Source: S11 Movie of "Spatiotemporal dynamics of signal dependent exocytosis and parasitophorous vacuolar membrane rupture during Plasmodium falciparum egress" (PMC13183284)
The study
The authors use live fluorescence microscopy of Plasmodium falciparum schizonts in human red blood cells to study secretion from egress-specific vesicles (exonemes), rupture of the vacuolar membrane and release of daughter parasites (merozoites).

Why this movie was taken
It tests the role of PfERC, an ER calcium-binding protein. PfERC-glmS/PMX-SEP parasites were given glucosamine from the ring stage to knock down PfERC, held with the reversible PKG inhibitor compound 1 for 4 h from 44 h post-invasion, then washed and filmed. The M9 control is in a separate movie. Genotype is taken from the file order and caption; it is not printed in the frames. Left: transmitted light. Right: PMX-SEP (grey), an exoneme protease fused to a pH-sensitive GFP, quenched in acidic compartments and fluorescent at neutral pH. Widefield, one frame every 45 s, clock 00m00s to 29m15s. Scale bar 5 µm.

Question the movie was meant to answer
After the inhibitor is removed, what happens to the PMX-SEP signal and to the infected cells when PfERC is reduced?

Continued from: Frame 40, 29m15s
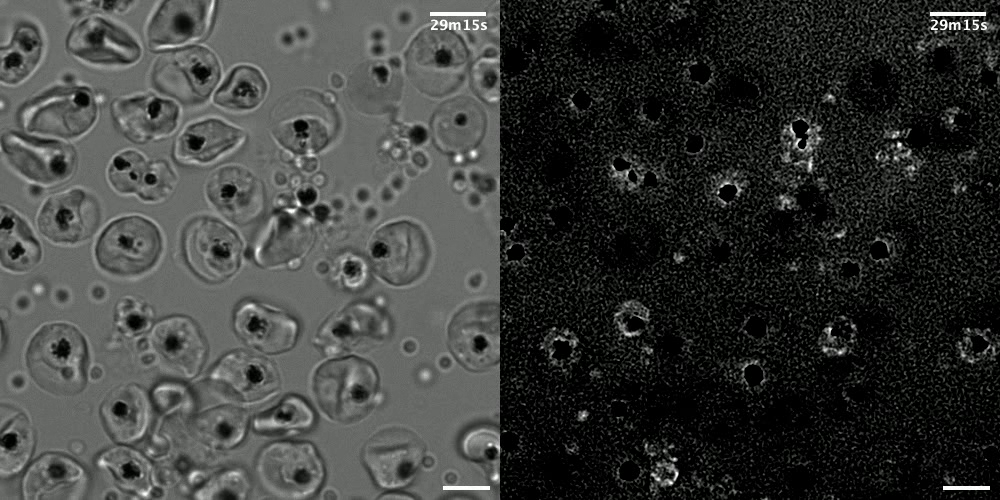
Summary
Each schizont packs merozoites inside a vacuole within a red cell. To escape, it normally uses PKG and calcium signals to discharge exonemes, whose proteases help open the vacuole before the host membrane breaks. At 00m00s two schizonts already show bright PMX-SEP around their haemozoin, consistent with reporter in a neutral vacuole, and others carry signal when they settle into view. A schizont at the field edge loses most of its signal between 11m15s and 12m00s while its host outline persists, probably vacuolar rupture; its merozoites escape only by 20m15s. A doubly infected red cell ruptures between 12m00s and 12m45s, freeing merozoites from one parasite while the dim sister stays closed. The brightest schizont's host collapses around it before it opens by 18m45s. The small bright schizont opens by 18m00s, most merozoites staying clustered. The teardrop-shaped one breaks up around then, and one in the lower cluster by 20m15s. After about 21m00s no further clear rupture follows. Other positive schizonts remain enclosed, and the followed dark ones neither switch on lastingly nor rupture.

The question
The movie answers it partly. After compound 1 removal, most infected cells neither gain lasting PMX-SEP signal nor rupture (compare 06m45s with 29m15s). Six schizonts, all already positive, break open: see 12m00s to 13m30s and 18m00s to 20m15s. In the authors' M9 control movie, 13 of 16 schizonts exceed twice background PMX-SEP at 3 min, against 6 of 27 here (22 of 32 against 11 of 43 at 12 min), and free merozoites crowd the control field later. Fewer positive cells and fewer escapes fit reduced PfERC impairing secretion and egress. Control cells also begin mostly positive, so the absence of a visible switch is not itself a knockdown effect. Earlier work found that PfERC loss blocks PMX and SUB1 maturation and vacuole rupture, with AMA1 localization unchanged (PMC7042697), so failed activation may contribute. One field per genotype, different display scaling, unknown knockdown, immaturity, weak reporter expression and an unlabelled vacuolar membrane limit this.

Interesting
1. Parasites sharing one red cell behave differently: one releases merozoites while its sister stays closed and dim (10m30s to 17m15s), and a second double infection is also positive mainly on one side (from 12m45s). Readiness may be set within each parasite and its vacuole. I am confident of the difference, not its cause. Label vacuoles and nuclei in double infections and compare stage and secretion.

2. The field-edge schizont loses reporter about 8 minutes before its host breaks (12m00s to 20m15s). Vacuole and host rupture may be unusually far apart here, perhaps because later proteolysis is weak. Confidence is moderate, because the cell is partly out of view. Label both membranes and time the two ruptures with and without PfERC.

3. Some PMX-SEP survives release: as merozoite-sized rings (18m45s), and as rings nearly 3 µm wide beside haemozoin in the lower cluster (from 21m00s). Reporter may remain on merozoites and on membrane fragments. Confidence is moderate. Co-label the merozoite surface and vacuolar membrane, and change external pH to separate exposed from internal reporter.

